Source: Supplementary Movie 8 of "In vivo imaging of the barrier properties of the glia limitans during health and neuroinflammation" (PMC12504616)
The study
The authors make a knock-in mouse in which the water channel aquaporin-4 carries the red protein mRuby3, marking the glia limitans, the astrocyte layer at the surface of the brain and spinal cord and around their vessels. They film it in living, anaesthetised mice by two-photon microscopy, alone or with other reporters.

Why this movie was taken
It belongs to the part on resident myeloid cells in mice without induced disease. Mice carry Aqp4-mRuby3 (red, glia limitans) and CX3CR1-GFP (green, myeloid cells: microglia, border-associated macrophages or BAMs, and some circulating monocytes). At the 1000 nm excitation used, collagen can also give a faint green signal. Imaging is through a cranial or a cervical spinal cord window. The file opens with a title card; the last frame is labelled "Spinal cord BAMs", with white arrows, a 30 µm scale bar and a clock at 39:30 (probably min:s). Other segments are likely, but their order and clocks are not known here. Acquisitions are described as 1 hour.

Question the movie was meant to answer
Do the green cells and their processes move over time, and how are they placed relative to the red glia limitans?

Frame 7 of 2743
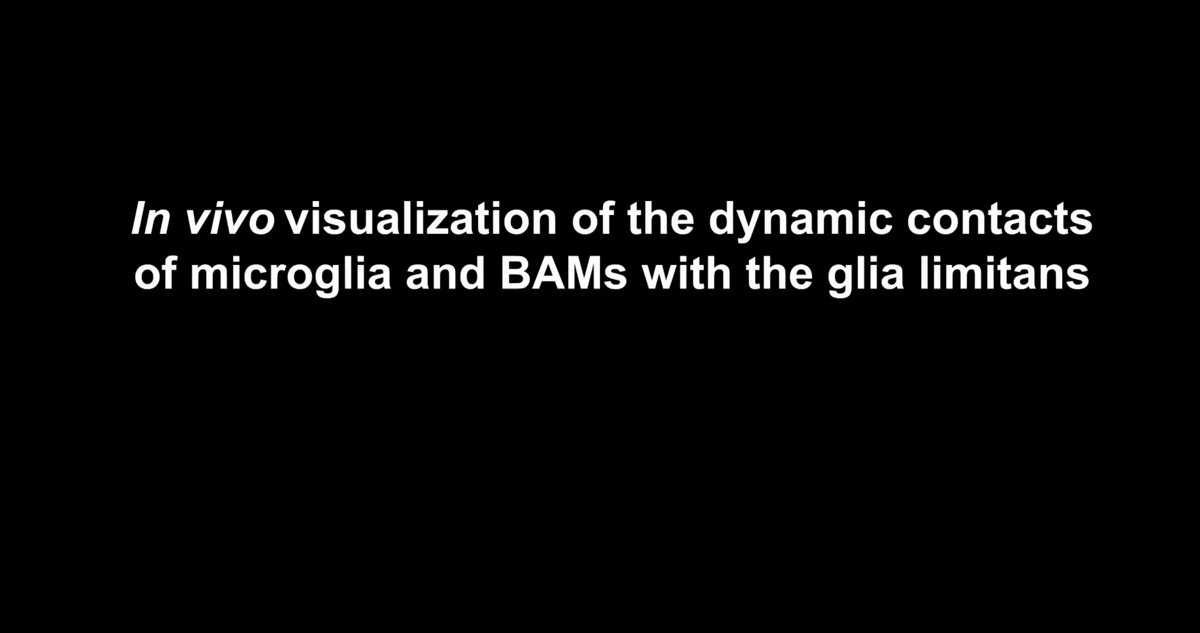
Astrocytes seal the surface of the brain and spinal cord, and sheathe the vessels that enter them, with tightly apposed endfeet resting on a basement membrane: the glia limitans. Aquaporin-4 is concentrated in the endfoot membrane facing that basement membrane, so Aqp4-mRuby3 marks this border in the living animal. CX3CR1-GFP marks resident myeloid cells on either side of it. Microglia live in the parenchyma and, in other in vivo studies, keep their somata nearly still while their fine processes extend and retract over minutes, driven by actin and steered partly by ATP acting on P2Y12 receptors. Border-associated macrophages live outside the endfeet, in the meninges and perivascular spaces, where they sample fluid and clear debris. Some circulating monocytes also carry GFP, and collagen can add a faint signal in the same channel, so position, shape and movement must help to identify cells.

The experiment asks whether, without induced disease, these cells touch the barrier from both sides, and whether those contacts are fixed or constantly renewed. The title card promises "dynamic contacts" of microglia and BAMs with the glia limitans, but no tissue is visible yet, so the state of the cells and the barrier is still unknown.

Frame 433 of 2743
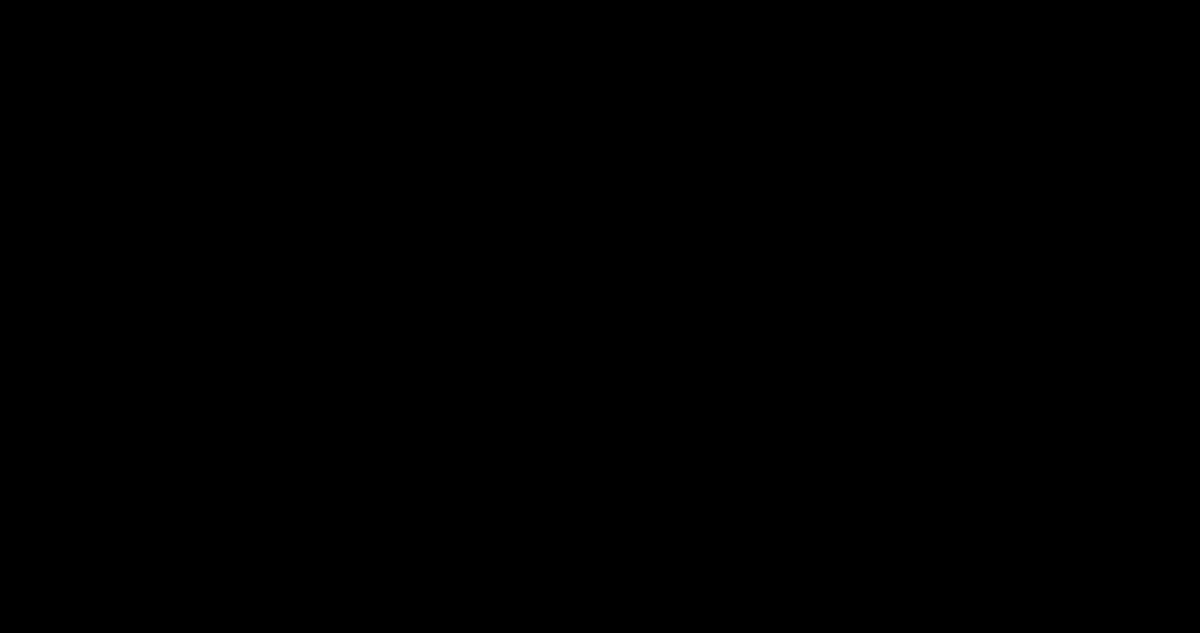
Neither the barrier nor its myeloid neighbours can be read yet: the frame is empty, with no Aqp4-mRuby3 endfeet, no CX3CR1-GFP cells, no scale bar and no clock. An actual loss of both signals from living tissue is not a sensible reading, because no tissue had been shown before; this is most likely an editing gap between the title and a recorded segment. It says nothing about whether microglia or BAMs touch the glia limitans, or whether they move.

When tissue appears, the useful test will be which side of the endfoot layer each GFP cell body sits on, and whether its processes change their contacts with that layer while the soma stays in place. If cells and endfeet shift together, breathing or pulse would be the better explanation than cell motility.

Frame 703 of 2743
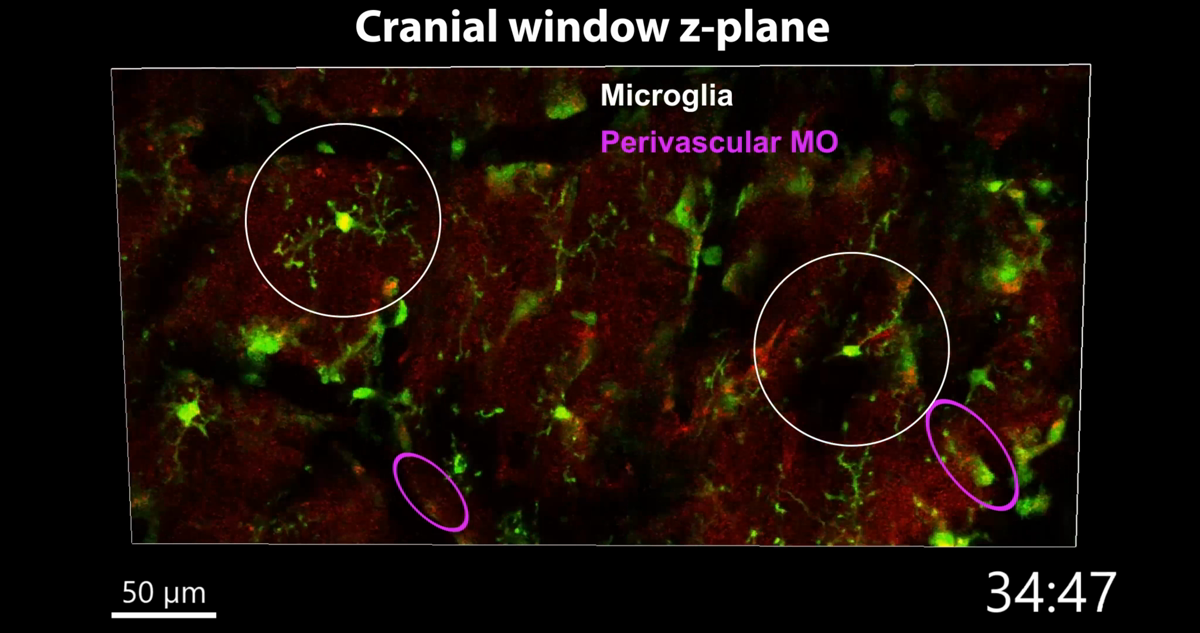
Microglia in the uninjured cortex keep their cell bodies parked while rebuilding their arbors. From 0:14 to 34:18 both circled somata hold position and the vessels around them stay still, yet the branches rearrange: between about 13 and 17 minutes the left cell extends a side branch that gains bulbous tips and then keeps them, and the right cell's upper arbor is redrawn between successive views. Local actin assembly and disassembly probably drive this, letting each cell sample its territory and nearby endfeet without migrating. Aqp4-mRuby3 also fills the parenchyma diffusely, probably in fine astrocyte processes, so overlap in one plane cannot prove contact with the barrier.

Perivascular macrophages lie elongated beside dark vessel lumens. They stay put through 34:18, though the right one changes outline modestly, suggesting slow remodelling.

At 34:47, in a single step of the recording (one image about every 90 s), the left macrophage is missing, the right microglia has lost most of its arbor, a dark area has opened beside it, and other ramified cells have appeared. Such simultaneous change in cells and astrocyte signal most likely means the tissue shifted in depth, not that cells migrated or retracted.

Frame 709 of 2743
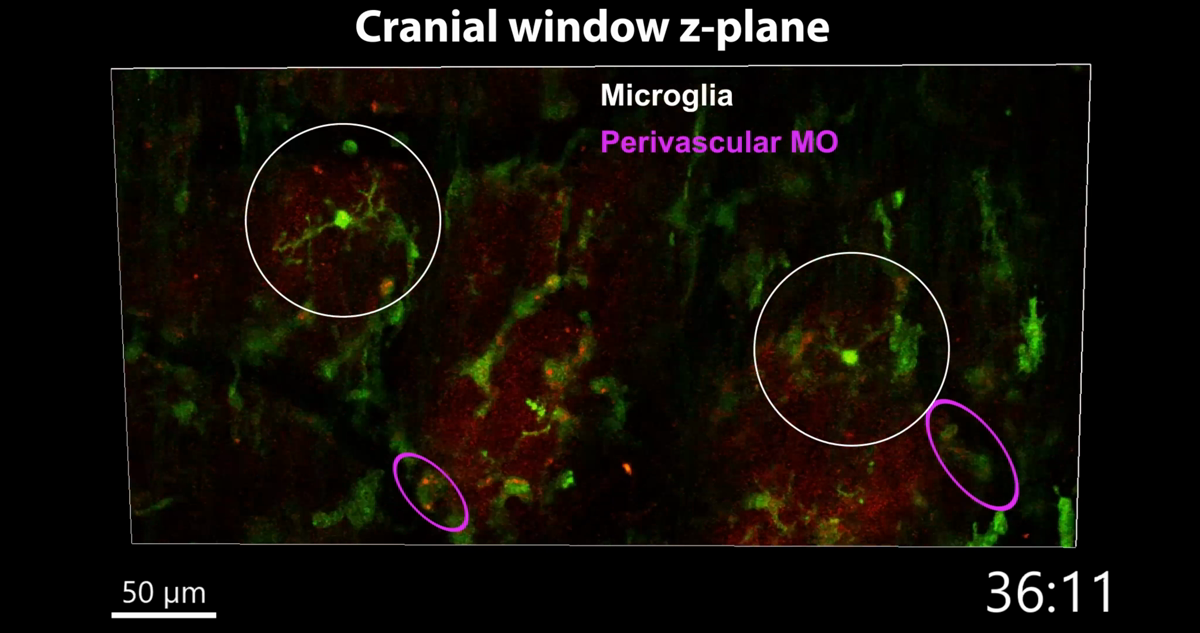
The tissue has most likely moved back along depth, so a different slice of the same cortex is in view; the cells themselves have not reorganised. One recorded image is held from 34:47 to 35:29, so its stillness carries no information; by 36:11, in the next image, almost every structure has changed together. The left perivascular macrophage, absent at 34:47, is visible again in its outlined site, and faint Aqp4-mRuby3 signal occupies part of the dark gap beside the right microglia. Both findings support the earlier depth-shift reading and argue against macrophage departure or local tissue loss.

Both circled microglial somata keep their lateral positions, consistent with anchored cells cut at another level. Their sparser arbors, and the left cell's missing bulbous tips, therefore cannot be scored as retraction. Broad, poorly branched GFP cells and faint fibrous streaks now appear while Aqp4-mRuby3 falls by about a third across the field; this probably means a plane nearer the pia, with macrophages and some collagen signal.

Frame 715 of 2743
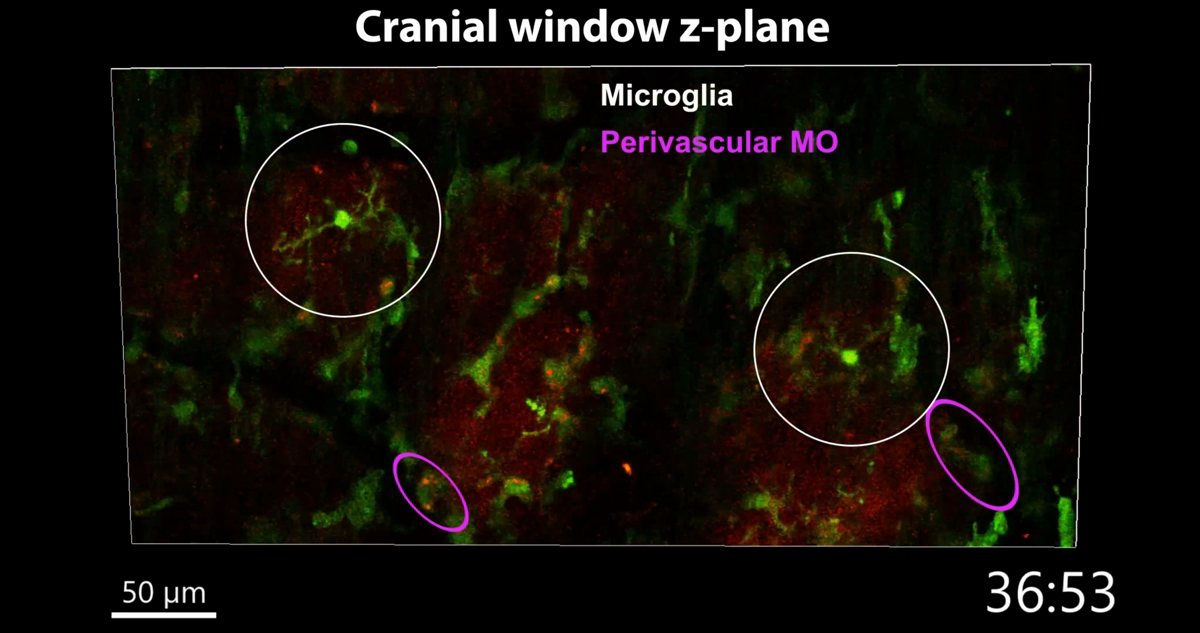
Nothing can be said about the movement of microglia or perivascular macrophages between 36:11 and 36:53, because the movie holds one recorded image: both circled somata, their remaining branches, the outlined macrophages, the broad GFP cells and the Aqp4-mRuby3 pattern are identical down to the fine speckle. The recording gains a new image only about every 90 seconds.

The stillness therefore shows neither that the contacts are fixed nor that the tissue has settled at this depth. The branch rearrangement seen before 34:47 remains the evidence for process motility, and the 90-second step sets what can be followed: tips moving a micrometre or two per minute would be tracked, while faster probing of the endfeet would be missed.

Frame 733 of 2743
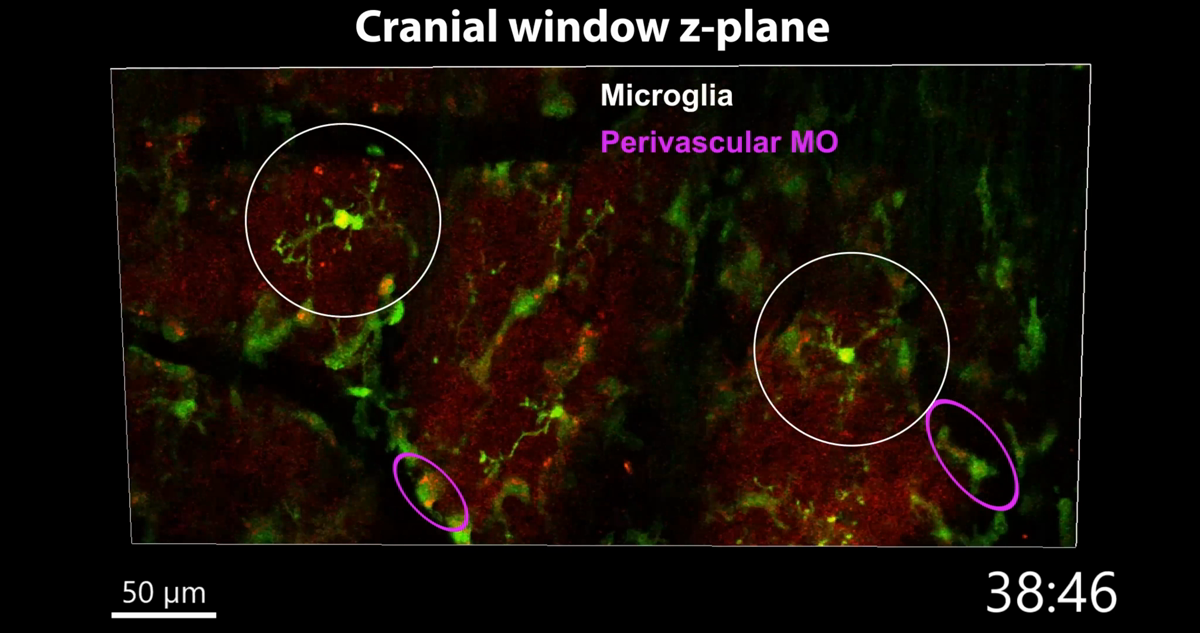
The cortex has most likely shifted in depth again, this time back toward parenchyma. Between the image held to 36:53 and the next one, shown from 37:36, the diffuse Aqp4-mRuby3 signal strengthens across the tissue, the dark vessel-like bands sharpen, and the broad GFP cells and fibrous streaks thought to lie near the pia fade or disappear. A microglial branch roughly 45 µm long is visible between the circled cells. It is not new growth: the same soma carried the same long branch, ending in a similar tuft, up to 34:18. New growth would also need about 0.5 µm per second between images roughly 90 seconds apart, well over ten times the 1.6–2.6 µm per minute measured even for damage-directed microglial processes in mouse cortex (PMC6513965).

The left microglia's bulbous tips are visible again, supporting the earlier decision not to score their absence as retraction. The bright lobe now touching its soma could be a thick process or a neighbouring cell; it is no evidence of division.

Both outlined perivascular macrophages remain at their sites, brighter and more complete. Signal in the mRuby3 channel overlaps the left one, perhaps from adjacent endfeet or autofluorescent lysosomes. From 37:36 to 38:46 one recorded image is held, so the lack of movement means nothing.

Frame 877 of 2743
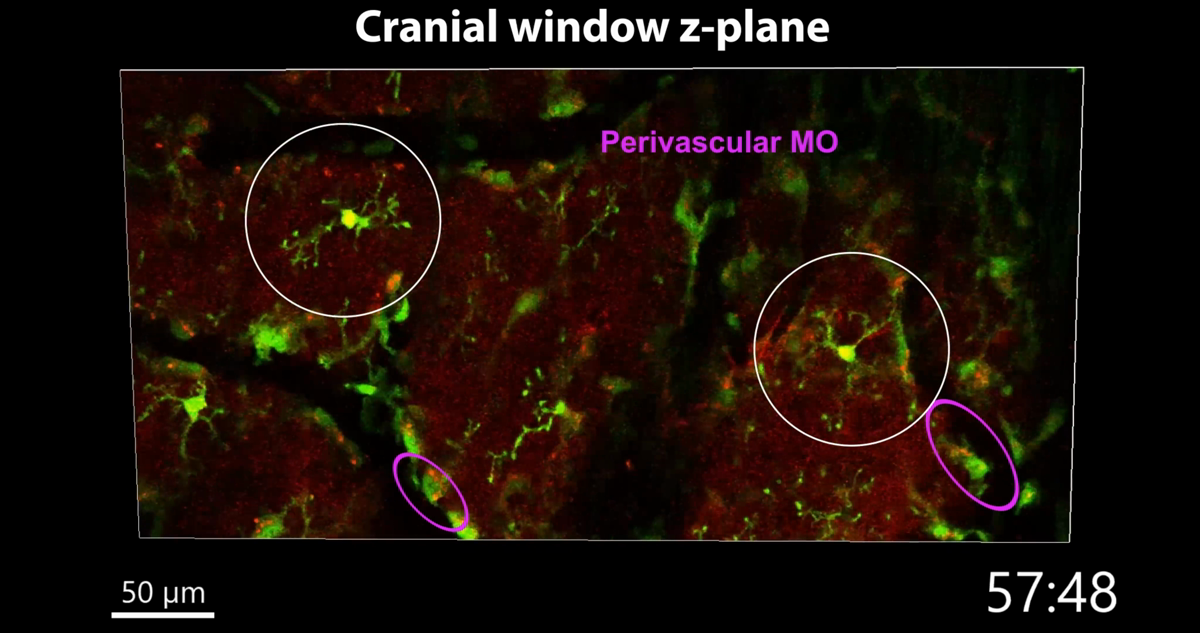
Microglia keep their somata anchored while remodelling fine branches once the tissue settles. By 39:29–40:39 the earlier plane has largely returned, with the microglia across the vessel back in focus. At 42:04 the left circled soma dims, in one image only, and it is bright again by 43:56, so a brief depth shift explains this better than any change in the cell. From 48:38 to 57:48 the vessel edges and cell bodies stay well matched, yet the left microglia's fine branches and tips are rearranged, probably by local actin turnover. Small depth changes may still contribute. The lobe beside its soma disappears and later returns only in part, which further argues against division.

The right microglia's branches reach toward vessel-like borders richer in Aqp4-mRuby3, placing them well to sample endfeet, though overlap here cannot prove contact.

Both outlined perivascular macrophages hold their sites with little net change. Other GFP cells beside the branching vessel, probably also macrophages, stay put but alter their outlines: one pushes a broad projection toward the dark lumen at 48:38, which narrows to a small bleb by about 51 minutes and is gone by about 53. This suggests protrusion and retraction in place within a few minutes.

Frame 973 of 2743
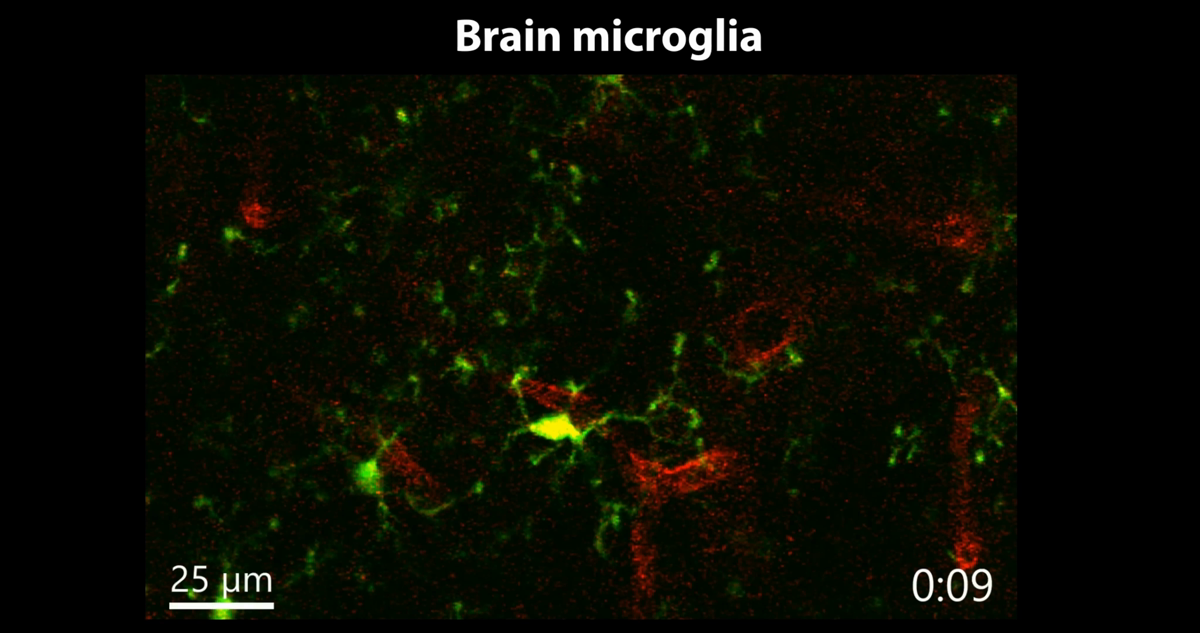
Microglia in this new field sit within a few micrometres of the perivascular glia limitans and send branches along it, well placed to sample endfeet from the parenchymal side. This is a different recording at 0:09, so nothing here has moved or changed from the previous cells. Aqp4-mRuby3 is concentrated in capillary-sized tubes and one ring, consistent with endfeet around vessels cut lengthwise and across; the weaker parenchymal signal may reflect depth or display settings.

Two GFP cell bodies lie beside such sheaths. The brighter one is probably crowded with GFP leaking into the mRuby3 channel rather than expressing AQP4. Its long branch reaches about 35 µm, loops around a dark round space, perhaps an unlabelled cell body, and ends at the forked vessel. Another process curves along the outer side of the ring, with a bulbous tip at its edge.

Isolated GFP fragments are probably branches crossing the plane. Whether these contacts persist needs later frames.

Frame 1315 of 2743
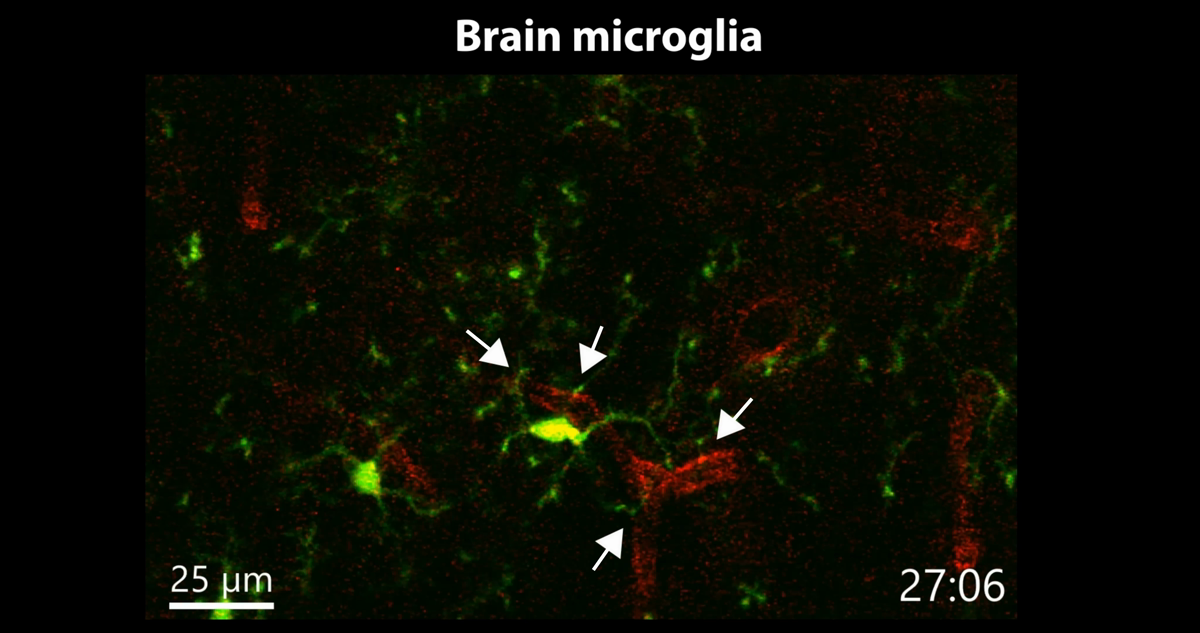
Microglia here combine lasting contact sites on the capillary glia limitans with fast remodelling elsewhere. The bright central cell keeps its soma in place for 27 minutes, and its two short processes meet the Aqp4-mRuby3 sheath just above it at nearly the same points in every image, with only their tips changing shape. GFP also persists at the two other arrowed sites: a thin process coming down onto the fork's right arm, and one beside the vessel stem that goes from curled to hooked to a thin arm still reaching the sheath. Adhesion to endfeet or basement membrane probably steadies these sites, though contact finer than optical resolution is unproven.

The long branch is far less stable. Its loop around the dark space opens by 4:51, one arm curves toward the ring-shaped vessel at about 13–17 minutes and then fades, and another offshoot bends down to the crotch of the fork by about 23 minutes and is still there at 27:06. The vessels move by less than about 0.2 µm sideways and keep their outlines, so tissue drift is unlikely.

GFP signal sits inside the left capillary in three successive images, about 3 to 7 minutes, and fills part of the ring-shaped lumen in one image near 9 minutes: probably circulating monocytes pausing for a minute or a few.

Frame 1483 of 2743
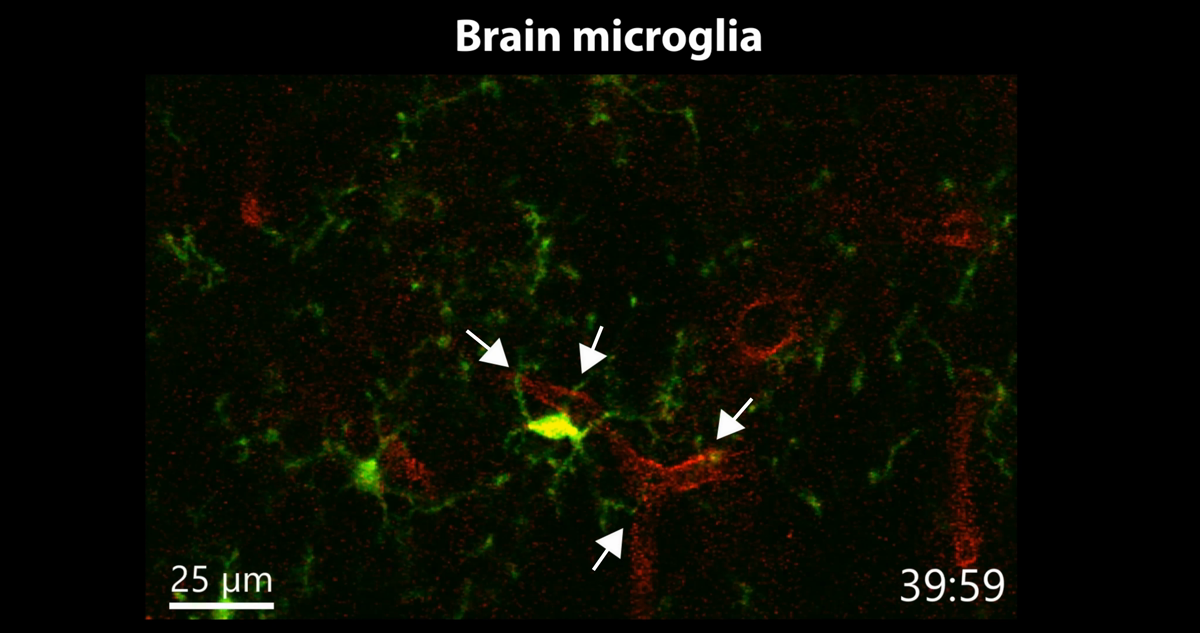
The central microglia keeps its footholds on the capillary glia limitans while rebuilding the branches around them. Its soma stays put, and its two short processes meet the Aqp4-mRuby3 sheath at nearly the same sites through 39:59, although GFP at the right-hand site falls to about half its early level. Contact at the vessel stem also persists, although that process is reshaped. At the arrowed site on the fork's right arm the descending process keeps its place, its overlap with the sheath brightening at times.

The long branch makes a shorter visit. Its offshoot ends in a bulb against the crotch of the fork from about 28:30 to 31:30, thins, and has left by about 33:30; the branch is then shorter and straighter and fades, while shorter branches multiply beneath the soma. A visit of roughly ten minutes in all, beside sites held for forty, suggests local cytoskeletal control rather than whole-cell withdrawal, though some branches may have left the plane.

GFP signal returns within the ring-shaped vessel for two successive images, from about 28:30 to 31:30, lying on one side of the lumen and then, fainter, on the other. A pausing monocyte fits this shift within the lumen, but repeated signal here could also be an overlapping process.

